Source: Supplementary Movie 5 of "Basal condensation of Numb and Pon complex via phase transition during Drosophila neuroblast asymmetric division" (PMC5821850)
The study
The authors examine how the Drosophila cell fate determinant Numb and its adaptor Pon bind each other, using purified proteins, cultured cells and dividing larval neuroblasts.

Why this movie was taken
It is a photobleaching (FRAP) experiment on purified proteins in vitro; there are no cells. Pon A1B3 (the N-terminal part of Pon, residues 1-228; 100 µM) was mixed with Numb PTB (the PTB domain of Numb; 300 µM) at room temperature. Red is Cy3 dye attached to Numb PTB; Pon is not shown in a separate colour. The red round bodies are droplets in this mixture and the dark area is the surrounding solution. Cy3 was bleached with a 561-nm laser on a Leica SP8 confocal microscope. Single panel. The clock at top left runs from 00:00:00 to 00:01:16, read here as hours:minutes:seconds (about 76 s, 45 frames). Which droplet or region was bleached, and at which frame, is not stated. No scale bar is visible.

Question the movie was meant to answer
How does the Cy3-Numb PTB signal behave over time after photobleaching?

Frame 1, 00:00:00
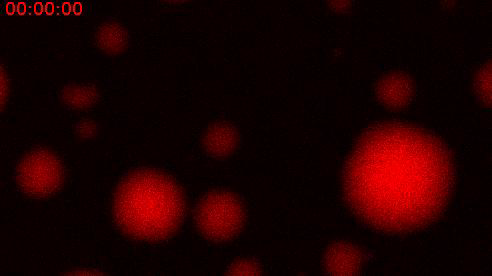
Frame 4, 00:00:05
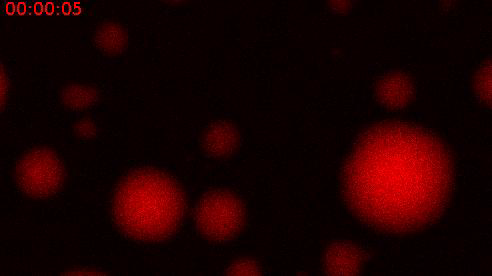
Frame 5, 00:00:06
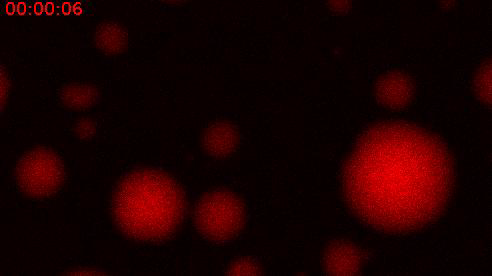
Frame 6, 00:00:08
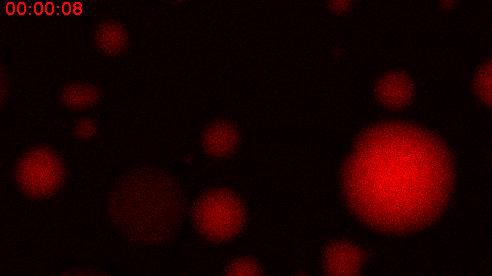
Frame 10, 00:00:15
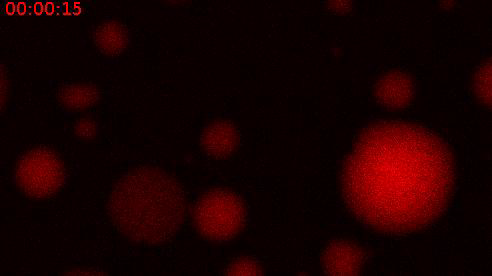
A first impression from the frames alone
Unbleached droplets fade by size, so the size-brightness ladder flattens over the movie. Seen: at the start, brightness rises with droplet size. The notes give about 40% central loss for the largest droplet, over a quarter for mid-sized ones and little more than a tenth for the smallest, and the largest loses much of its bright-centre profile. Inference: under equal scanning, every droplet may drift toward a balance between dye loss and fresh Numb PTB from solution, and small droplets refresh faster because of their surface-to-volume ratio. If so, the unbleached droplets are an unplanned continuous-bleaching exchange assay across sizes. Rivals are focus drift toward the glass, slow wetting, nonlinear display, or bleaching that depends on how crowded the dye is.

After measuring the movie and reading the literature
Small protein droplets resist fading; large ones dim
In one movie of nine Numb/Pon protein droplets that were not deliberately bleached, repeated scanning dimmed the centre of the largest by about 40%, the two middle ones by about 30% and the small ones by 0-16%, possibly because small droplets swap in fresh dyed protein faster.

First, what is missing. Whether exchange causes this pattern needs crosslinked droplets, a changed scan dose and z-stacks, none available. One available test went against the simple account: the deliberately bleached droplet does not converge with the others.

Numb PTB and Pon form liquid droplets said to trade molecules with the solution. Here one droplet was bleached and nine others in view were only scanned.

The observation holds in this one movie. Central signal fell 40% in the single largest droplet, about 30% in both mid-sized ones, 10-16% in five of five small ones and not at all in the smallest. The rank correlation with radius is -0.90, and -0.77 without the two extremes. The large droplet's bright dome flattened while its edge kept its signal. Clipping and display rescaling do not explain it.

The best reading is dye loss balanced by resupply. Six of six smaller droplets level off; the three larger ones keep fading. When the other droplet was bleached, eight of nine brightened, by 6-8% in four of six smaller ones and 2-3% in the three larger, as if an unrecorded pause let them refill; the 15 px droplet did not. Exchange with a pause fits better than bleaching without a plateau or uniform bleaching with linear drift. The pause is inferred.

Several measurements speak against a clean version. Initial brightness predicts loss at least as well as radius, and the two are inseparable here, so thickness or dye crowding may matter. Pre-bleach fading is already graded, more than the model predicts for the big droplet, and the steps are larger than predicted. The bleached droplet levels near 0.40 of its start, while droplets larger and smaller sit at 0.60 and 0.70, and its centre does not lag its rim. A slow fraction, limited supply or optical blur must be added. A nonlinear axial shift remains possible. Movie 4 dims all sizes alike, but with another dye and scan.

The source claims exchange. Fig. 6b appears to show this field, and its averaged curve drops before the pulse, so fading is visible; its dependence on size is neither reported nor plotted. Supplementary Fig. 7a shows Movie 4, not FRAP.

Bleaching during capture competing with exchange is already modelled, and slower exchange in larger droplets is predicted and measured. What is left is one Numb/Pon example, and a practical caution, itself inferred: unbleached droplets used as fading references may need to match the bleached one in size and brightness.

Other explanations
1. Local thickness or dye crowding (brightness-dependent bleaching), about 20%. For: brightness predicts loss at least as well as radius; big rim and small droplets behave alike at equal brightness; graded pre-bleach slopes. Against: plateaus in six of six smaller droplets; the upward step.
2. Axial shift plus uniform bleaching, about 15%. For: outlines widen up to about 0.8 px; the frame-6 step resembles the late change. Against: edge widths do not change consistently; a linear drift, even with a free step, fits worse. A nonlinear drift was not modelled and there is no z-stack.
3. Wetting or flattening, about 4%: outline grows under 1% in the big droplet.
4. Display or compression, about 3%: noise-versus-mean unchanged; the background step is unexplained.
5. Reversible Cy3 dark state, about 3%: could lift signal at frame 6, but gives no size dependence by itself.

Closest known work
Nearest: PMC3415426 (opened passages) models exchange plus bleaching during image capture and says the plateau can be lowered without an immobile fraction; same physics, but cellular binding sites and no droplet sizes.
PMC11424094 (opened): theory, recovery time rises with R and R²; pulse bleaching.
PMC13645380 (opened): measured exchange time versus radius in DNA nanostar droplets (a + bR²); pulse FRAP.
PMC8580480 (opened): whole-droplet FRAP theory; imaging bleaching minimal and not modelled.
PMC5821850 (source, opened): exchange claimed, size not examined.
Left as new: only the Numb/Pon example and the size-graded fading of undeliberately bleached droplets. Seven searches showed no such report in titles or openings. PMC12873376 and PMC9758202 not opened.

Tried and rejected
Clipping, display gain, strong gamma, drift: not the cause. One exchange rate for all droplets: worse (rms 0.046 against 0.026). No-plateau bleaching and linear focus drift: worse. One well-mixed pool including the bleached droplet: fails. Depletion near the bleached droplet: neighbour 0.70, distant equal-sized droplet 0.71, none seen. Separating size from brightness: not possible with n=9. R versus R² scaling: not claimed. Correction to my first draft: five, not six, droplets lie at 15-21 px, and early losses are size-graded in the disc measure rather than equal.

